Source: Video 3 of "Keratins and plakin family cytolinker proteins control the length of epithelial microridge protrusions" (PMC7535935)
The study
The authors image the skin of living, anaesthetised zebrafish embryos to ask how the cytoskeleton and its linker proteins shape microridges, which are laterally elongated protrusions on the apical surface of periderm cells, the outermost skin layer. Finger-like, actin-based protrusions on these cells are called pegs.

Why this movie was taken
To follow the surface protrusions over minutes at two ages, 24 and 48 hours post-fertilization (hpf). The matching figure describes the cells as wild type; no drug treatment is mentioned. The file shows two confocal time-lapses one after the other, each introduced by a title card; they are different cells, not one continuous recording. The caption gives the marker as Lifeact-mRuby (the related figure says Lifeact-GFP); either one reports F-actin. Display is inverted grey: darker means more signal. The printed clock (m:s, upper left) starts at 00:00 and reads 04:30 in the last frame; it presumably restarts for the second clip, and frames are probably about 30 s apart (inferred). Scale bar 5 µm.

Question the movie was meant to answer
How, if at all, does the F-actin pattern on the cell surface change over about 5 min at each age?

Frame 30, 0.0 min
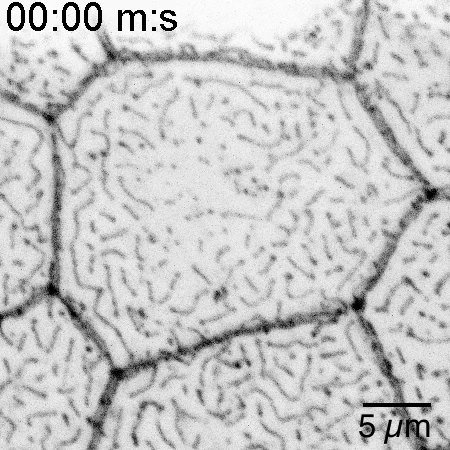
The periderm is the fish's outermost skin, a sheet of flat, tightly joined cells whose apical membranes rise into F-actin-filled protrusions. In other work on these cells, pegs form first and then join end to end into microridges (PMC10238495), which lengthen as the skin matures and help organise the glycan and mucus coat (PMC6704121). Actin assembly and turnover, myosin contraction in the apical cortex, and proteins linking filaments to the membrane and to keratins are all thought to contribute. Lifeact reports F-actin but cannot separate these contributions. The movie asks whether the protrusions are fixed or still being remodelled over minutes, at two ages.

Here, in the 24 hpf wild-type clip named by the opening card, the central cell, roughly 25 µm across, carries a mixed population: dot-like pegs, short rods and curved ridges up to several micrometres long. This fits a surface partway through building ridges, though one frame cannot show whether pieces are joining or breaking. The longest ridges tend to lie near the borders, some running parallel to them, while the middle holds more short, faint pieces; in other work, too, ridges become prominent first at cell boundaries (PMC6704121). Neighbouring cells show similar mixtures. Dense F-actin lines the cell-cell borders, strongest at several vertices where cells meet, consistent with junctional actin belts holding an intact sheet together.

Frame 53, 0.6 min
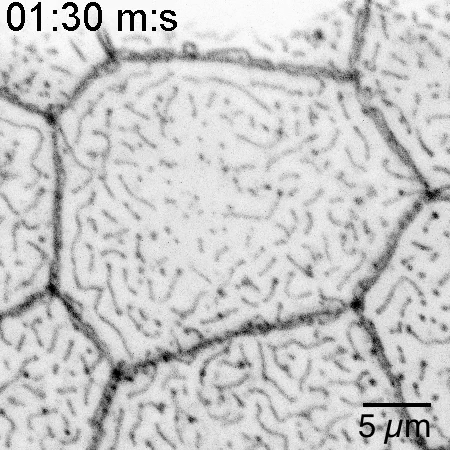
By 01:30 on the printed clock, the 24 hpf cells are joining some protrusions and taking others apart within tens of seconds, although most pieces stay where they were. In the neighbour below the central cell, a short rod joins the end of a curved ridge by 00:30 and is still attached at 01:30, while a long arc under the shared border thins almost to a gap. Near one vertex, the central cell swaps partners: a border-parallel ridge begins joined to a side ridge that reaches toward the vertex, and by 01:00 its upper stretch ends freely while its lower stretch continues only into the side ridge. Elsewhere in this cell, the neck between a peg and a nearby arc strengthens at 00:30, making a hook, and weakens again by 01:30.

Traffic runs both ways. A faint ridge mid-cell loses much of one end, and a dense F-actin cluster near the lower border fades. Other border-parallel ridges and the junctional belts barely change, and the sheet shifts by less than 0.05 µm, so movement is unlikely to explain the joining. Probably local actin turnover, perhaps with cortical myosin pulling pieces together, drives the rearrangement; Lifeact alone cannot tell which.

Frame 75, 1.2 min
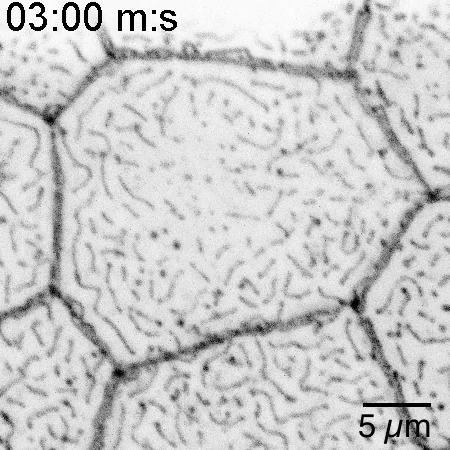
The cells keep exchanging protrusion connections without gaining longer ridges overall: pieces in the central cell still average about 1.4 µm, so this 24 hpf surface looks more like ongoing turnover than steady assembly. In the neighbour below, a ridge and a short rod join into an L by 02:00 and stay joined to 03:00, while the long arc that had thinned in the same cell is cut through by 02:30.

F-actin also builds up and disperses locally. One ridge cluster gains a dense patch at 02:00 that has largely thinned by 03:00, leaving two arms in a hairpin, and some pegs mid-cell darken or pale within about 30 s. Such swings can mimic joining. A U-shaped ridge in the lower part of the central cell has been there from the start, though its base pales and darkens, and a short arc near a vertex in the neighbour to the right looks like two pegs whenever its ends are densest. Brief bursts of polymerization or contraction could shift the F-actin in this way.

The border-parallel ridges are steadier but not fixed: most of the left one keeps its course, yet a weak gap appears near its lower bend by 03:00. The cell outline holds, so the rearrangement is within the apical surface.

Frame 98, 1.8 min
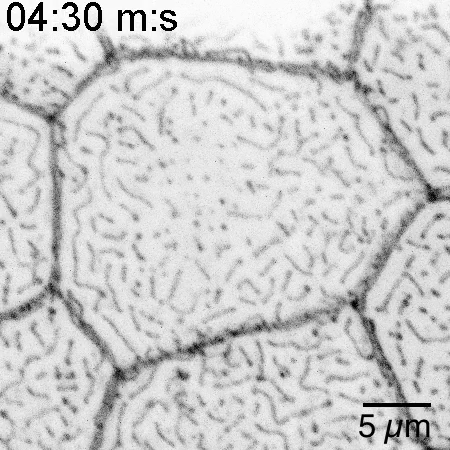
The central cell now takes apart some of the connections it recently held, while making others elsewhere on the same surface. Near its lower-left corner, the hairpin with two arms comes apart into separate rods by 04:30. The weak gap in the left border-parallel ridge opens into a break by 03:30 and has not resealed by 04:30, so even the long, steadier ridges can be cut. The hook near the lower border also parts at its bend by 04:30. Toward the opposite side of the cell, two rods and a peg fuse by 03:30 into one zigzag ridge that is still joined at 04:30.

Pegs come and go quickly: several F-actin-dense ones in the lower middle pale within 30 s and are mostly gone by 04:00, while ridges beside them stay visible, which argues against a simple focus change. Probably their filaments disassemble, perhaps supplying actin or merging elsewhere.

After 4.5 min, the surface is still a mix of pegs, rods and ridges. About nine-tenths of the starting protrusion length in the central cell still has a protrusion in place, and the number of pieces (about 130) and their total length have hardly changed. Joining and breaking are therefore roughly balanced, and net lengthening, if it occurs, must be slower than this exchange.

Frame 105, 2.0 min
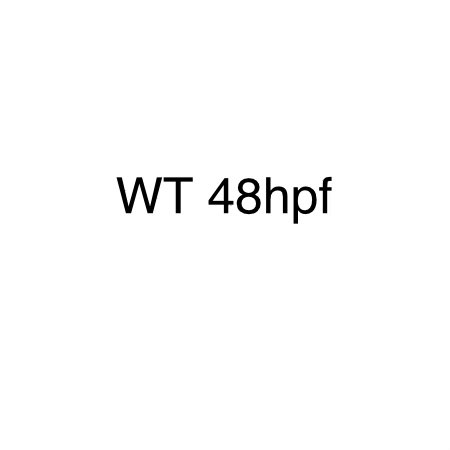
No cells are shown here: the title card, "WT 48hpf", ends the first clip and confirms that the next cells are wild type and a day older than the 24 hpf ones just seen. The disappearance of the 24 hpf surface is therefore an edit, not a loss of F-actin.

In other work, ridges start as F-actin punctae and by 48 hpf cover most of the periderm surface (PMC6704121). Because different cells are imaged, the second clip can show how a more mature surface behaves, but not how the earlier ridges got there. The useful comparison is whether older ridges still join and break within tens of seconds. If they do, maturation lengthens ridges without freezing them; if they hold still, something, perhaps keratin or stronger membrane-actin linkage, has probably stabilized them, or actin turnover or cortical contraction has slowed.

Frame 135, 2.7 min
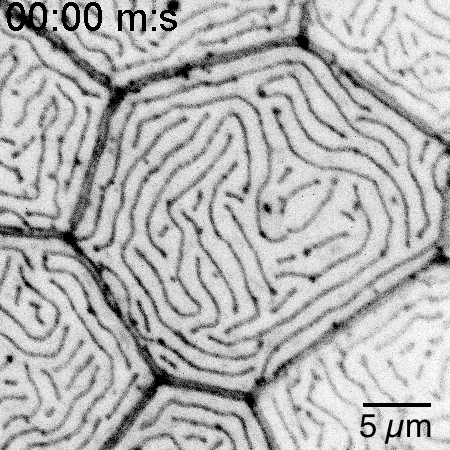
At 48 hpf, the periderm cells have organised most of their surface F-actin into long, continuous microridges, with only scattered pegs and short rods left. The clock has restarted at 00:00, so these are the second clip's cells. The central cell is about as wide as the earlier one, yet one of its ridges winds for roughly 20 µm, against several micrometres at 24 hpf. A larger apical surface is therefore unlikely to account for the difference.

The ridges follow the cell borders at the periphery and fold into hairpins inside. They keep a regular spacing of about 1.2 µm (mostly 0.9 to 1.5 µm) and rarely branch or cross, so a shared cortical process, perhaps contraction or membrane tension, probably spaces them. Right of centre, a sparser patch keeps short rods and an F-actin-dense peg, so maturation is uneven within a cell. Some ridge ends also carry dense F-actin spots, possible sites of growth or shrinkage, but one frame cannot show whether these ridges still join and break.

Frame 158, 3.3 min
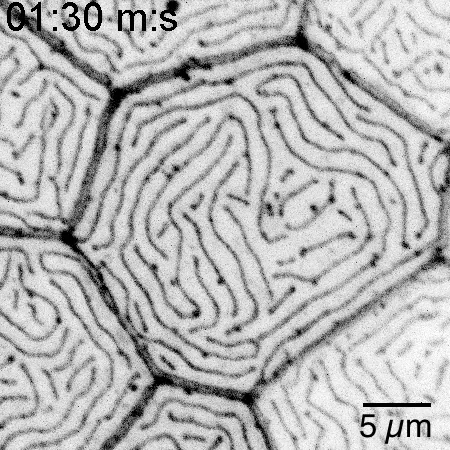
At 48 hpf the periderm cells hold most long microridges in place while still remodelling short stretches. Through 01:30 on the restarted clock, the border-parallel ridges and inner folds of the central cell keep their courses, and only about 1% of its ridge length is lost, against about 4% over a similar time at 24 hpf. In its sparser patch, a curved ridge separates from the adjoining arc by 01:00, and the F-actin-dense peg gives way to smaller pegs. A faint spur on the same curved ridge at 01:00 becomes an F-actin-dense peg against its side by 01:30, so new protrusive material forms as well. The hairpin near the upper border is closed from the start and stays so, although the F-actin at its tip thins.

F-actin density fluctuates within otherwise stable ridges. Dense spots fade at some ends and appear mid-ridge elsewhere, a few within 30 s but most over a minute or more, while the ridge beneath them remains. Some ends barely move as their spots fade, so these spots do not reliably mark growth or shrinkage, although in other work at this age moving actin clusters went with local rearrangement (PMC10238495). Filaments probably turn over inside a ridge while membrane linkage or keratin preserves its shape; photoconverted actin does exchange within ridges in minutes in older larvae (PMC4309568), but Lifeact cannot test this here.

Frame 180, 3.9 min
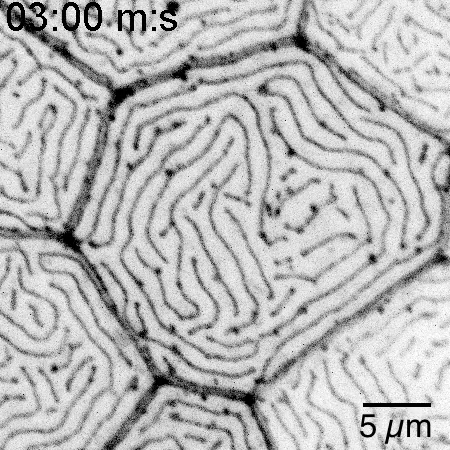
The 48 hpf cells keep their long-ridge layout while pegs and short rods go on rearranging, so the visible changes of connection involve mainly the short pieces. In the central cell's sparser patch, a curved ridge is reshaped and appears to take in an F-actin-dense peg beside it by 03:00, while the rod above becomes more beaded. In the lower-left neighbour, near its vertex with the central cell, a peg and short rod give way to two pegs by 02:30, then one elongated protrusion by 03:00. These are small shifts: over the first three minutes the cell loses only a few percent of its ridge length, with no large excess in the sparse patch.

Most long ridges keep their courses, and the hairpin near the upper border persists while its tip becomes denser. A large hairpin bend lower in the cell loses its dense spot but keeps its shape, again separating F-actin density from ridge extent. Probably short protrusions have more free ends and fewer neighbours to confine them, whereas packed ridges limit one another's movement; stronger membrane or keratin attachment could also explain this.

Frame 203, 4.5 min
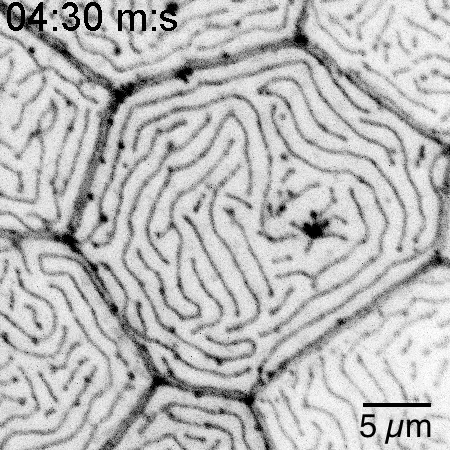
In its sparser patch, the 48 hpf central cell builds a sudden focus of F-actin that draws in or absorbs nearby short protrusions. By 03:30 a diffuse F-actin haze fills the gap between the curved ridge and the rod below, and Lifeact signal within 3 µm has nearly doubled in 30 s, more than gathering those ridges alone would readily supply. By 04:00 it has condensed into a dense, star-shaped cluster about 2 µm across, with the remains of those ridges radiating from it, and it persists at 04:30. Haze before compaction suggests a burst of cortical actin assembly followed by contraction. Myosin-driven apical contraction is reported to bring pegs together, and myosin filaments to promote ridge fusion and fission, in periderm (PMC10238495), but myosin is not labelled here, and local membrane repair or internalization could look similar.

The surrounding long ridges barely shift, so any pull stays local: between 03:00 and 04:30 the patch loses about a tenth of its ridge length and the rest of the cell about 1%. Near the lower border, a hairpin loses its side link to a neighbouring ridge by 04:00, showing that long ridges can still be cut. Over these minutes, maturation has limited remodelling without freezing the surface.

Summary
Periderm cells cover their apical surface with F-actin protrusions that they keep remodelling while junctional actin belts hold the cell outlines steady. In the 24 hpf clip, pegs, short rods and modest ridges joined and separated within about 30 s. A border-parallel ridge swapped partners by 01:00, a ridge and a rod joined into an L by 02:00, a long arc was cut by 02:30, another border-parallel ridge broke by 03:30 as rods fused into a zigzag, and a hairpin split by 04:30. The number of pieces and their total length barely changed, so joining and breaking were roughly balanced.

In the 48 hpf clip (different cells), the cells carried long, evenly spaced ridges that mostly kept their courses for 4.5 min. Changes of connection involved mainly short pieces in a sparse patch, where F-actin condensed into a star-shaped cluster by 04:00, although a hairpin near the lower border also lost its link to a neighbouring ridge. Turnover of actin, perhaps with cortical myosin contraction, probably drives the rearrangements; myosin is reported to promote ridge fusion and fission (PMC10238495), yet inhibiting it left ridge length and layout unchanged in larvae (PMC4309568). Crowding or stronger membrane or keratin attachment may hold mature ridges in place. None of these was tested in this movie, but in a companion movie of the study, mutant cells with truncated plakin linkers carried short pieces and pegs while full-length linkers gave long ridges.

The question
The F-actin pattern changes over about 5 min at both ages, but more widely at 24 hpf. There, cells connect, break and lose protrusions across much of the surface, and about 10% of the central cell's protrusion length is gone from its place after 4.5 min; compare 00:00 with 03:00, and the break in the border-parallel ridge from 03:30. At 48 hpf the loss is about 3 to 4%, much of it in the sparse patch after 03:00, and the cells keep most long ridges while rearranging short pieces and a few ridge connections. The movie clearly shows that remodelling continues at both ages. It answers only partly whether remodelling slows with age: each age is represented by one field, faint young protrusions are easier to lose from view, and short clips of different cells cannot show how ridges matured or what drives their exchange.

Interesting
1. The 48 hpf central cell gathers a diffuse F-actin haze (03:30) into a star-shaped cluster (04:00 to 04:30) with ridge remnants radiating from it, and local Lifeact signal nearly doubles within 30 s. This could be a contractile pulse with new assembly, membrane repair or internalization. The event is clear, but its cause is uncertain and it was seen once. Imaging myosin and a membrane marker with Lifeact, with and without myosin inhibition, would separate these.

2. At 48 hpf, F-actin-dense spots appear and fade along ridges whose shape holds, about a quarter of them fading within 90 s, suggesting that filaments turn over inside a stable protrusion. I am fairly sure of the fluctuations, less of the turnover, since clustering would look similar; photoconverted actin did exchange within ridges in older larvae (PMC4309568). Photobleaching labelled actin within single ridges at both ages, alongside a membrane marker, would test it.

3. The largest change at 48 hpf falls where ridges are sparse, while nested and border-parallel ridges hold still. Packing may confine neighbours, or attachments may differ. I am only moderately sure of the pattern, because most of the patch's excess comes from the single F-actin burst and there was no large excess before 03:00. Tracking many cells would relate local spacing to joining and breaking rates; laser-cutting a packed ridge would test confinement.

